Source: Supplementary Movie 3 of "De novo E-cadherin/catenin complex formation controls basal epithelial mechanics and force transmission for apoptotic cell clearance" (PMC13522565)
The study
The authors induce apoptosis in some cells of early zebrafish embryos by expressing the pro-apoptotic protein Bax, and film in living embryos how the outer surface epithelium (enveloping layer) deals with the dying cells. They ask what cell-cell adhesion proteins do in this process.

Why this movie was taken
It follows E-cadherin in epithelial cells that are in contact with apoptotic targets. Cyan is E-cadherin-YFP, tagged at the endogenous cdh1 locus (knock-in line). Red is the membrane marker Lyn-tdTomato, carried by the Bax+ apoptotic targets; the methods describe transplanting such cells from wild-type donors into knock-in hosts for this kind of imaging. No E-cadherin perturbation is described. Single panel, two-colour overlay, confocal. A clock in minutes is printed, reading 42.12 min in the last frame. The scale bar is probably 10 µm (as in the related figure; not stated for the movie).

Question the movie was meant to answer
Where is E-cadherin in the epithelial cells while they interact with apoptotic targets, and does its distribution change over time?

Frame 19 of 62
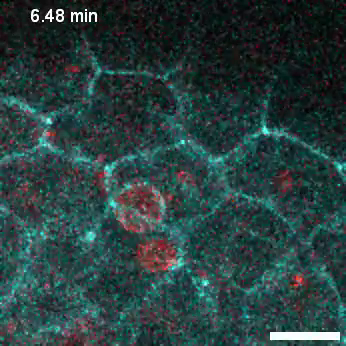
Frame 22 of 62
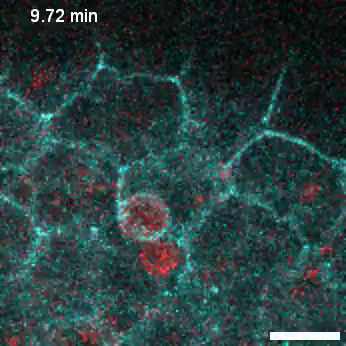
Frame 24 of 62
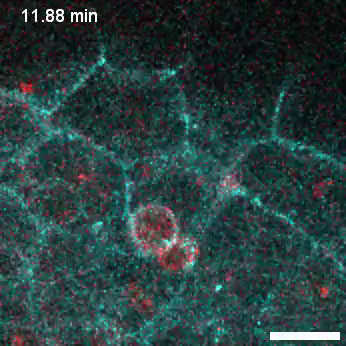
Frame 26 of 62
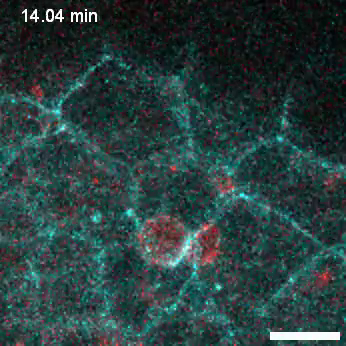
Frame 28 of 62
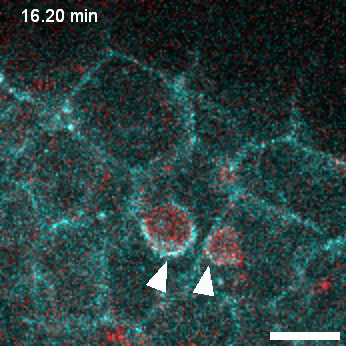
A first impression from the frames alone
E-cadherin goes through two enrichment rounds on one corpse: near-ring, open cup, loss, then a new ring. Seen: E-cadherin nearly rings the corpse at about 10 min, is an open cup at 14 to 17 min, is mostly gone as a rim at 19 to 21 min, then returns as a crescent, a C and a full rim by about 30 min, and persists. At the low point (frames 41 to 42) faint E-cadherin is spread over the corpse face, and the outline is not smaller and looks slightly elongated along the border. A simple move of the plane toward the corpse's cap should shrink the profile, so focus alone does not fit easily. Inference: a first cup may fail or relax and the host cell may try again, with E-cadherin dispersing and re-gathering. Against this, the second target loses its patchy rim over the same minutes although it lies in another cell's outline, and that synchrony points to a shared cause such as a plane shift.

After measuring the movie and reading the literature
E-cadherin rim around one corpse dims, then returns
In one zebrafish embryo movie, the adhesion protein E-cadherin lights up around one dying cell (1 of 2 followed), fades by about 40% for some eight minutes and then brightens again, but the single view shown cannot tell a second engulfment attempt from the corpse shifting its position or height in the tissue.

The surface epithelium of the early zebrafish embryo engulfs dying cells, and E-cadherin gathers where an epithelial cell wraps its target. The question is whether one corpse here is wrapped twice. The tests that would decide it, neighbouring planes or a marker of the host membrane or actin, do not exist in this movie, so the cause stays untested.

The change itself is seen, on 1 of 2 corpses. Rim E-cadherin averages 64 grey levels above background at 8.6-16.2 min, 39 at 18.4-25.9 min and 65 from 27 min; random nearby circles give 12-16. It survives shifted or resized circles and leaving out the side facing the other corpse. Overall signal is flat. The loss is partial: top and right empty, but the lower left, along a host border, is largely kept. E-cadherin over the corpse face is seen in only two of eight dip frames, and the outline does not shrink.

The leading reading is local geometry: the corpse, at a lower corner of its host, shifts or rolls and the section grazes a coated face. The brief face signal, dimmer red and abrupt change support this. The constant outline and six dip frames without face signal speak against it. Edge sharpness, which does separate tissue levels in the lipid movie, is flat through the dip; this argues against a large shift of the whole field, not a small local one.

A real second round gains some support, because the side facing away from the other corpse also dips (58, 36.5, 77). The border then sweeps round the corpse as crescent, C and ring. Retraction was not seen. A third reading, two different contacts, fits the side facing the second corpse, which falls most and recovers least as the corpses separate (89, 28, 53), but cannot explain the whole dip.

The second corpse loses its rim and does not regain it, apart from a weak late rise. This fits the paper's single transient enrichment and means a shared plane shift alone fails. None of four other movies shows loss and return, though each follows few events.

The paper cites this movie for E-cadherin at two cups; Supplementary Figs 1, 2 and 4 show one rise and fall, stalled cups in morphants, and a lipid target, but no second round. The main figures could not be viewed. Failed uptake is known for macrophages on soft beads (PMC8585483). A full E-cadherin shell just outside the plane at 18-26 min would end the claim. This is a modest lead.

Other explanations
1. Real second round, about 25%: a cup relaxes and E-cadherin disperses and regathers. For: eight consecutive frames; outline unchanged; the dip survives when T2-facing directions are left out (57, 39, 65) and is seen on the side facing away (58, 36.5, 77); host border forms crescent, C and ring in frames 46-50. Against: no marker of host membrane or depth; partial loss; lower-left wall kept; 1 of 2 targets, 0 of 4 other movies.
2. Two different contacts, about 22%: the first arc is largely the wall against T2 and a neighbour's border, the later ring the host's own cup after the corpses separate. For: the T2-facing side falls most and recovers least (89, 28, 53) while centre-to-centre distance grows from 46 to 80 px; brightest arc at 14-15 min lies between the corpses. Against, from the added test: the away side dips too, so this cannot be the whole cause; a near-complete ring (coverage 0.96-1.0) existed at 8.6-11.9 min.
3. Normal removal from a new phagosome followed by fresh enrichment, about 4%. T2 fits simple removal; T1's return and persistence for about 15 min do not.
4. Noise, bleaching, compression or tracking error, about 2%: excluded by random circles, flat global signal and jitter tests.

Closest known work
Nearest opened: PMC13522565 (source; passages read, not the whole paper): same movie and protein, cup localisation and one transient enrichment; no return after loss.
PMC8585483 (passages read): macrophages on soft beads, about 14% partial-eating attempts and 24% popping events. Same: engulfment can fail or release. Differs: single macrophages, beads, actin and myosin; no E-cadherin, and no re-formed cup on the same target in the passages read.
Abstract only: PMC7262594 (Drosophila macrophages switch engulfment strategy), PMC13142426 (Myo1e/f and cup closure).
Searches returned no two-round E-cadherin record; they match titles and abstracts only.
Left as new: an E-cadherin rim on one corpse that halves and returns, of unknown cause.

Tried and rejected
Centroid tracking merged the targets; first rim measurement used circles of half the true size (rim values discarded, sharpness kept); one script crashed, rerun. Embryo edge position (rho -0.22, p=0.20) was null and has no positive control. Dark-cytoplasm fraction (rho 0.04, p=0.84) was null but hardly separates epithelium from interior in the lipid movie (0.32 against 0.29), so its null is uninformative. A shared rise and fall of T1 and T2 was not found (rho -0.23). 'All of the dip is the lost contact with T2' was rejected. Bleaching rejected.

